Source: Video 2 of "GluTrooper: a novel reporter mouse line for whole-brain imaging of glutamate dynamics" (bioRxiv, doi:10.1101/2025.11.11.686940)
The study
The authors made a ROSA26 knock-in mouse with Cre-dependent expression of the fluorescent glutamate sensor iGluSnFR3, crossed it with Emx1-Cre mice to express the sensor in excitatory neurons of the cortex, hippocampus and olfactory bulb, and tested the sensor in slices and in awake mice.

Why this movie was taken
It is part of a sensor specificity test. Acute brain slices from these mice were imaged ex vivo while L-glutamate or D-glutamate was applied at the same concentration (500 µM). Videos 2 and 3 show this pair; from the order in the text this one is probably L-glutamate, but no label confirms it. The sensor sits on the outer cell membrane and reports extracellular glutamate (brighter when glutamate binds). Single panel; the colours appear to be an intensity scale (black/purple low, yellow high), not separate markers. Frame interval, moment of application and scale are not given; many frames in the file are repeats.

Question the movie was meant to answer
Does sensor fluorescence in the slice change when this stereoisomer is applied, and if so where, when and by how much?

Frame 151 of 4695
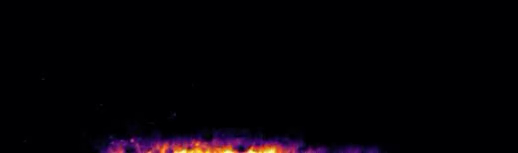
The tissue is an acute slice from a mouse whose Emx1-lineage excitatory neurons carry iGluSnFR3 on their outer membrane, so dendrites, axons and somata together form a felt of sensors facing the extracellular space. Normally, glutamate released at synapses stays there only for milliseconds, because astrocytic transporters such as GLT-1 and GLAST clear it and hold the resting level very low. Bath application of 500 µM glutamate should challenge that clearance. L-glutamate should fill the sensor's binding pocket, while D-glutamate should fit poorly, if the sensor is stereoselective. L-glutamate would also excite the neurons, so released transmitter could add to the signal, and transporters would delay its rise deep in the slice.

The sensor has already begun to respond. For about the first hundred frames the field stays dark apart from a few fixed specks, which is the usable baseline: resting sensor lies below the display range. From about frame 105 a band of neuropil at the edge of the field lights up, and by now it covers nearly 4% of the field, strongest away from its ragged border. Small dark gaps in it are probably vessels or cell bodies, which lack sensor inside. Extracellular glutamate is therefore probably rising, although the band may appear first simply because its sensor is densest or best lit. The dark expanse beyond is either bath or tissue still below the display range.

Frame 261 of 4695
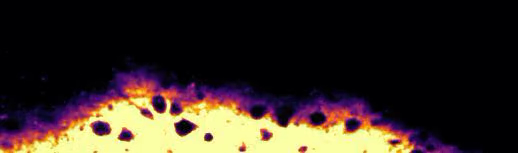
Sensor on neurons farther and farther from the field edge is lighting up, so at least part of the dark expanse is tissue. The bright area grows at a nearly steady pace, from about 4% to 27% of the field, and each patch of neuropil passes from dark through dim to the display ceiling. Sensor-free gaps persist in place as the boundary passes, and one tapers into a thin process, so many are probably neuronal somata (one perhaps pyramidal), outlined by bright membranes around dark interiors.

This fits extracellular glutamate rising as added L-glutamate enters the tissue and outruns astrocytic uptake; depolarised neurons may add their own release. Whether glutamate itself travels is open: a nearly uniform rise across tissue with graded expression, depth or illumination would push the same brightness boundary outward, and so would inward diffusion. The somata stay put with stable outlines once surrounded by bright neuropil, which argues against drift and against a large focus change. Saturation hides how high glutamate rises behind the boundary.

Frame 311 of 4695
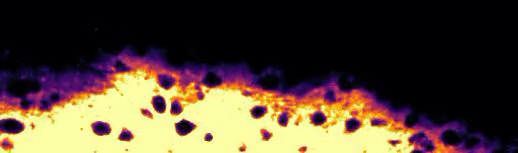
Sensor-bearing neuropil keeps recruiting outward at almost the same pace, reaching about 40% of the field, most clearly on the flank that lagged before, where a broad dim zone brightens together while its inner part reaches the display ceiling. Two faint specks there were already visible before this brightening and stay in place, so tissue was present all along. As neuropil signal rises, what looked like merged voids resolves into separate dark profiles, probably neighbouring somata with newly visible neurites between them.

The simplest reading is that extracellular glutamate is still climbing and occupying more sensor. The broad, simultaneous brightening fits a rise shared by unevenly bright tissue as well as it fits diffusion, and offers little support for a sharp spreading depolarisation. Somata well inside keep their outlines, so neither gross swelling nor a large focus shift is evident there.

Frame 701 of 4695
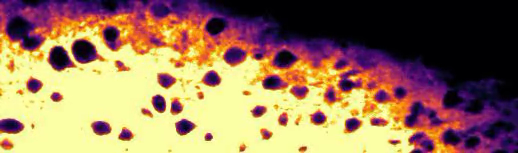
The neuropil's response is fast first and then settles. The first third of the interval brings about three fifths of the gain, as sensor-bearing membrane lights up well beyond the lagging flank; the middle third adds less, mainly toward the rim, and the last third little, with total signal topping out near frame 680. Two large profiles, probably neuronal somata (one tapering into a process), emerge with bright neuropil squeezed between them, then hold their position and shape.

Behind the rim, a mottled band has stayed just below the display ceiling for most of the interval. This suggests that local glutamate delivery and uptake are nearing balance, or that sensor occupancy is approaching its limit, with expression, depth or access setting the remaining gradient. Only the fully clipped interior remains unreadable.

On the lagging flank a broad void fills with neuropil around a smaller soma. Dim membrane or out-of-focus fluorescence rising above the display floor would do that without any movement. Somata inside the bright tissue keep their size to within a few per cent and shift by less than half a pixel, so I see no need to invoke swelling or a focus change.

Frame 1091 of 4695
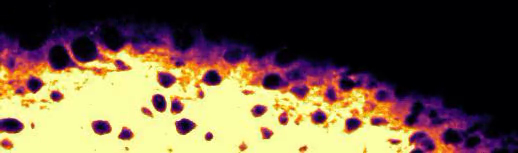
The sensor's response is now reversing. From about frame 720 to 750 the outermost, dimmest neuropil fades first, and the loss spreads steadily inward until several rim somata disappear into the dark. This also happens on the flank that lit up last, so the plateau was brief. Falling extracellular glutamate, through washout and astrocytic uptake, would let glutamate unbind from sensor. The inward order need not mean that the rim clears first: tissue that is dimmest for reasons of expression, depth or illumination drops below the display range first in any general fall. Bleaching could add to a proportional loss, but the switch from rise to fall needs another cause.

Cell outlines change in step with brightness. One slit-like profile in the fading band widens into a large, dark soma-like void, and a small triangular profile, possibly a proximal dendrite, emerges beside a stable soma. Both looked the same when the neuropil was equally bright during the rise. This suggests the same fixed cells being seen as a surrounding glow fades, with no clear evidence that the optical section has moved. The clipped interior could be losing signal too, unseen.

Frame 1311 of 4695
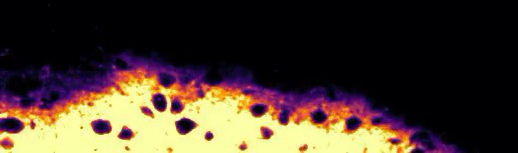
The sensor keeps losing signal, faster than over the previous interval, and the loss is uneven. Neuropil on one flank drops from near the display ceiling to almost dark, mostly in the second half of the interval, while the neighbouring crest retreats less. The bright neurite between two large rim somata thins, fades and disappears with them. Falling glutamate, through washout and astrocytic uptake, would release sensor and could produce this dimming; local differences in sensor density, depth or uptake could set which tissue darkens first.

Some small profiles grow and then merge into darkness with their neighbours. Much the same sequence ran in reverse during the rise: by frame 1265 voids, somata and neuropil texture closely match those at frame 313, when the tissue was about as bright. Deeper somata keep their shape and shift by less than a pixel. The cells therefore seem to be in the same optical section throughout, and brightness alone can account for the changing outlines. A small movement locked to the response is not excluded. The clipped interior remains unreadable.

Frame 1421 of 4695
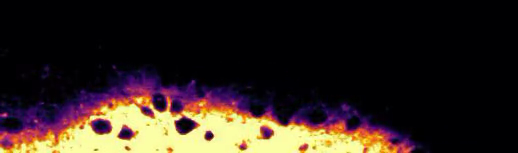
Sensor on the outer neuropil keeps losing signal at a steady pace, with no sign of recovery. On the crest and the flank that lit up last, tissue at the display ceiling drops into the intermediate range, so part of the once unreadable interior is dimming too. Elsewhere the ceiling boundary barely moves while neuropil around a row of rim somata fades, leaving a steeper drop at the edge.

Several of these rim somata stay faintly outlined in place, and deeper ones keep their position and shape. Just inside the rim, tiny dark specks enlarge without drifting as bright neuropil around them fades, as expected if signal is draining from fixed tissue. Falling glutamate, through washout or astrocytic uptake, is the simplest account. Without an application time or an unclipped interior, their shares cannot be separated, and neither can a uniform fall be told from one that starts at the rim.

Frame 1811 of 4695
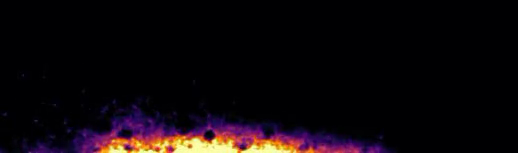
The sensor signal is now falling well into tissue that was unreadable. Neuropil around the inner somata drops below the display ceiling and becomes mottled, then largely fades, while both flanks go nearly dark. The loss runs inward with no burst or rebound, but it slows: total signal falls about half as fast at the end of the interval as at its start. One large soma loses its bright surround from the outer side first and merges into the dark without drifting, and a small round soma deeper in keeps its place.

Falling extracellular glutamate, through washout and astrocytic uptake, would empty the sensor this way. A uniform fall across unevenly bright tissue would give the same retreating edge, and the tissue that lit up first is now the last to darken.

One triangular soma loses its tip and becomes a smaller-looking oval. The same cell was an oval at frame 177 and showed its tip by frame 209, when its surroundings were brighter, so its outline follows brightness in both directions. It is weak evidence for a change of depth, and I read this loss mainly as sensor dimming.

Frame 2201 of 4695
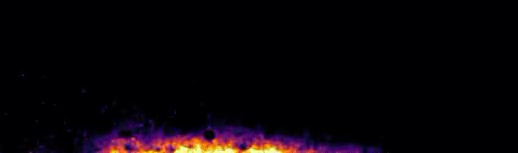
The sensor's fall pauses and then resumes. Signal loss slows after frame 1811, almost stops between about frames 1880 and 1990, then starts again at a gentler pace than over the previous interval. The same structures dim in place. Around a wide soma near the rim, small bright patches of neuropil keep their arrangement as they weaken, and a faint streak beyond them, probably a neurite, lingers before almost vanishing. That soma and the small round one deeper in hold their position.

The brightest interior is falling too: its unreadable core breaks into mottled neuropil with readable intensities. The pause suggests that glutamate supply and removal briefly balanced, perhaps because bath exchange or uptake was uneven, although repeated frames could also stretch time here. Slower loss would fit extracellular glutamate approaching a lower level as washout and astrocytic uptake continue and the sensor unbinds. Bleaching could contribute to the slow part, but a steady bleaching decay would not pause. The signal is still well above the dark field at the start of the movie, so no return to baseline is visible yet.

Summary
Emx1-lineage neurons carry iGluSnFR3 on their outer membranes, so dense neuropil reports glutamate outside the cells, while sensor-free interiors, probably somata, stay dark. The field is dark for about 100 frames. Signal appears near frame 105, spreads steeply to frame 311, peaks near frame 680 with about 74% of the field above threshold and a third at the display ceiling, and reverses from about frame 720. It falls through frame 1811, pauses near 1880–1990, and has disappeared into the starting darkness by about frame 3300. At frame 2201 the bright area is still about one and a half times that at frame 151.

The full return, after a dark start, suggests reversible binding: probably added glutamate outpaced astrocytic uptake, then washout and transport emptied the sensor. Tissue darkens in the reverse of the order in which it lit up, and images of equal brightness from rise and fall show the same cells in the same places. A shared rise and fall across unevenly bright tissue explains this more simply than a travelling front, though diffusion is not excluded. Times are frame numbers only.

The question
Yes: sensor fluorescence changes strongly and reversibly. It starts from a dark baseline, begins near frame 105, reaches half its peak near 305 and its peak near 680, falls to half near 1290, and is gone by about 3300. It spans most of the visible neuropil, with the field edge first to brighten and last to dim. Video 3 of the same paper, presumably the other stereoisomer, shows neuropil that only drifts slightly, with no comparable transient. Together the pair fits a sensor that answers L-glutamate and not D-glutamate, in line with reported high selectivity for glutamate over other amino acids and transmitters (PMC10250197). No label confirms the isomers, and no application time ties the response to the drug. The size of the response cannot be judged: saturation hides the peak, resting sensor lies below the display floor here but is visible in Video 3, and the tissue fields differ.

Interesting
First, the signal rises faster than it falls: about 200 frames from onset to half-peak, but about 600 from peak back to half. Clearance may be limited by slow washout or loaded transporters. The sensor itself can compete with transporters and delay uptake after synaptic release (PMC7255799), though that effect lasts milliseconds and probably matters little here. My confidence is low, because repeated frames distort timing and clipping at both ends distorts the curve. Blocking GLT-1 and GLAST with TBOA, with known timing and an unclipped scale, would test this.

Second, profiles that seem to change shape, such as a triangular soma becoming an oval, repeat the same shapes at the same brightness on the way up and down. They therefore track sensor brightness and need no swelling or focus shift. A small movement locked to the response remains possible. Volume imaging with a glutamate-insensitive membrane label would separate the two.

Third, I treated the sensor as purely neuronal, but in other work the Emx1 lineage includes cortical astrocytes as well as excitatory neurons (PMC8897866). If the reporter is active there, part of this neuropil signal could come from astrocyte membrane beside the transporters. These frames cannot show it, so this is a guess. Staining for sensor with astrocyte and neuronal markers, or using a neuron-restricted Cre, would test it.

